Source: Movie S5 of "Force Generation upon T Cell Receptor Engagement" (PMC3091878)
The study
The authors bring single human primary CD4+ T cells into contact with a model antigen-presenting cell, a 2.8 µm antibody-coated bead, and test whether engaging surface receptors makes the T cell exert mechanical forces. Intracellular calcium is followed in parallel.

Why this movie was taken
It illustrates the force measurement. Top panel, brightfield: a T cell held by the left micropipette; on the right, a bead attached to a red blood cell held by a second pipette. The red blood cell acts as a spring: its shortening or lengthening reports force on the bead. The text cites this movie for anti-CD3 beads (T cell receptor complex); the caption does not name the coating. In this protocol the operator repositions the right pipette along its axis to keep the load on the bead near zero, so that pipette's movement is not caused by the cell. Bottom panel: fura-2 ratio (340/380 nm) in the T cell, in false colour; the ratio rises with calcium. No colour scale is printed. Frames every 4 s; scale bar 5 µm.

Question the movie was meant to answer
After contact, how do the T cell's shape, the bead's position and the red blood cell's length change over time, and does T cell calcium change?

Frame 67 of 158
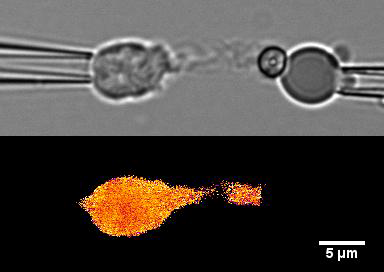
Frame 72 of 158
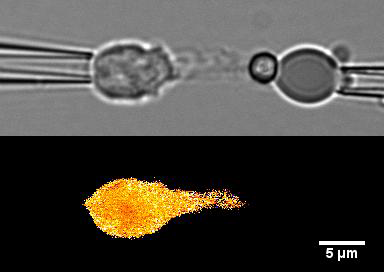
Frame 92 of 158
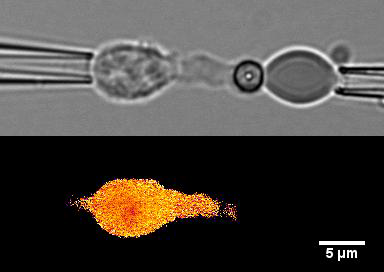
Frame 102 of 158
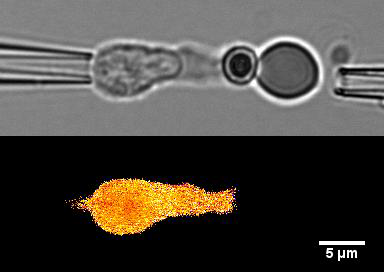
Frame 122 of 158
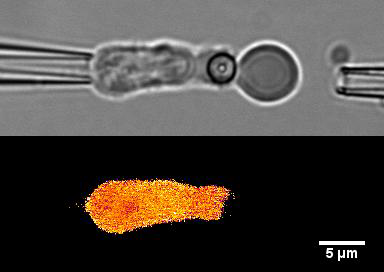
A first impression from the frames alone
Sudden loss of load produces no elastic snap of the arm. The T cell has stretched the red blood cell to about 8 µm, and the load then falls from its maximum to nearly zero within about one frame. The red blood cell recoils, but the bead does not jump toward the T cell: it continues at about 0.03-0.04 µm/s, only modestly faster than just before release, and then slows. The fastest retraction comes more than two minutes later. An arm storing elastic strain should shorten quickly when unloaded, and a motor near stall should speed up markedly. Inference: the arm is stiff or viscous, and shortening is limited by an internal process such as actin disassembly or network flow, well below stall. A recoil smaller than the tilt and focus change of the bead, or a T cell body that yields, could be missed.

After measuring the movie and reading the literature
T cell arm: missing snap proves little
In the one event seen, when the stretched red blood cell slipped from its pipette the bead did not jerk toward the T cell, but the stretch relaxed over about 20 seconds rather than at once and the bead moved in faster meanwhile, so the missing snap does not show whether the arm is elastic.

The first reader saw a T cell drag a stretched red blood cell out of its pipette without any elastic snap, and inferred a stiff or viscous arm with a motor well below stall. The tests that would decide this (an independent load reading, faster imaging, bead height, repeat releases) cannot be run: there is one event, in one cell, at 4 s per frame. None of five other movies opened shows such a release in the sampled frames.

The absence of a large jump is real. No one-frame inward step during release exceeds 0.18 um, and artificial jumps of 0.11-0.54 um are recovered in full. The fastest retraction comes about 2.4 minutes later, near 0.08 um/s.

Two supporting statements fail. First, the stretch does not vanish in one frame: the red blood cell's height recovers over frames 95-101, half by frame 98. If shape follows load, which is untested, unloading took 20-24 s. Second, the bead was not moving at 0.03-0.04 um/s beforehand. It was almost stationary in frames 91-94, then accelerated as the stretch fell, peaked at 0.046 um/s, and slowed to 0.0135 um/s. It also swung 0.9 um sideways and changed focus.

This is compatible with recoil during slow unloading. A displacement proportional to lost stretch improves the fit in 4 of 4 overlapping windows, giving 0.35-0.46 um; a speed that rises with unloading does nearly as well in 2 of 4 and worse than plain drift in one. Earlier, retraction slowed from 0.041 to 0.006 um/s as the red blood cell stretched, the direction expected near stall.

Several measurements go against this reading. At full stretch the bead still moved at 0.023 um/s in frames 86-91. Its speed soon after release equals the loaded average. Speed and stretch correlate weakly (r = 0.32-0.42). Retraction is pulsatile, and the displacement during release is ordinary, at the 58th percentile. If force fell abruptly and the red blood cell merely rounded slowly, a step of only 0.1-0.2 um would again favour a damped arm. So I put causation by unloading at about 0.5, and claim only that this event does not support the first reader's inference.

The paper says cells often drag the probe out, but analyses only the first 30 s of pulling (Fig 3). Pulled protrusions elsewhere are described as viscoelastic (PMC3579816).

One tentative side observation: after release the body front advances, and the arm shortens at about 0.04 um/s from both ends. There is no valid rate from before release for comparison.

Verdict: no abrupt snap is seen, but its absence is uninformative; cause and mechanism remain untested.

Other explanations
(1) Reader's reading: arm stiff or viscous, motor well below stall. For: no one-frame step above 0.18 um; speed at 105-109 equals the loaded average; fastest pull unrelated to release. Against: retraction slowed from 0.041 um/s (68-78) to 0.006 um/s (79-86) as the RBC stretched, then rose at release, though it was 0.023 um/s in 86-91. About 0.15.
(2) Spontaneous pulsing of retraction, unrelated to release. For: comparable or larger peaks near frames 69, 76, 111, 120, 134, 146, and ordinary displacement percentiles. Against: the peak falls inside the unloading window, although a pulse could itself have caused the slip. About 0.4.
(3) Load dropped abruptly near frame 96 and the RBC rounded slowly by creep. For: a gap opens by frame 97. Against: RBCs normally recover shape in well under a second (established knowledge), so a residual force such as suction inflow or a tether is more likely (inference). If true, a step fit gives a jump of about 0.1-0.2 um, which favours a stiff or damped arm. About 0.2.
(4) Tracking, focus or tilt artefact. Tracker disagreement is up to about 0.1 um; the z change is unmeasured. Both pipettes' x drift is at most about 0.1 px. It can bias, but is unlikely to create, the 0.73 um shift. About 0.1.
(5) Drag on the freed RBC: femtonewtons by a Stokes estimate (inference). Below 0.01.
These overlap and do not sum to one.

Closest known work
Nearest opened: PMC3091878 (source). Same: the cell drags the probe out of the pipette. Left as new: only the time course of the bead during that slip, in one cell, without an established cause.
PMC3579816 (passages opened): protrusions pulled from HEK cells fit a standard linear solid (k0 about 349, k1 about 32 pN/um; both lower after F-actin disruption). Same: protrusions behave viscoelastically. Differs: passive pulling, another cell type, relaxation at fixed length rather than release.
PMC6689027 (passages opened): retracting filopodia withdraw a bead from an optical trap, maximal force near 5 pN. Same: a load pulled out of its holder. Differs: thin filopodia; no recoil described in the passages seen.
PMC8964576 (passages opened): review citing the source; no release experiment in the passages seen.
PMC5299216 (abstract only): actin-turnover-dependent retrograde transport of a bead.
Seven searches found no T cell load-release experiment; they cover only openly licensed titles and abstracts.

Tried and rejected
Bead-to-rear-edge distance as load gauge before frame 90: rejected, the edge finder locks onto the RBC tongue inside the pipette and gives a false drop from 94.8 to 82.2 px at frames 88-89. Fura mask tip as arm-tip marker: rejected, threshold-limited and jumps at frame 90. Thresholded RBC mask: unstable. Forward tracking of the body front from frame 78: rejected, it jumps to an internal organelle after frame 85, so the printed 78-94 front speed and arm rate (-0.027) are invalid; my earlier draft's pre-release arm rate is withdrawn. Drift: both pipettes' x shift at most about 0.1 px in frames 94-105. Force in piconewtons: not estimated, since this probe's stiffness is not given, the stretch is beyond the linear range and the tongue slips.

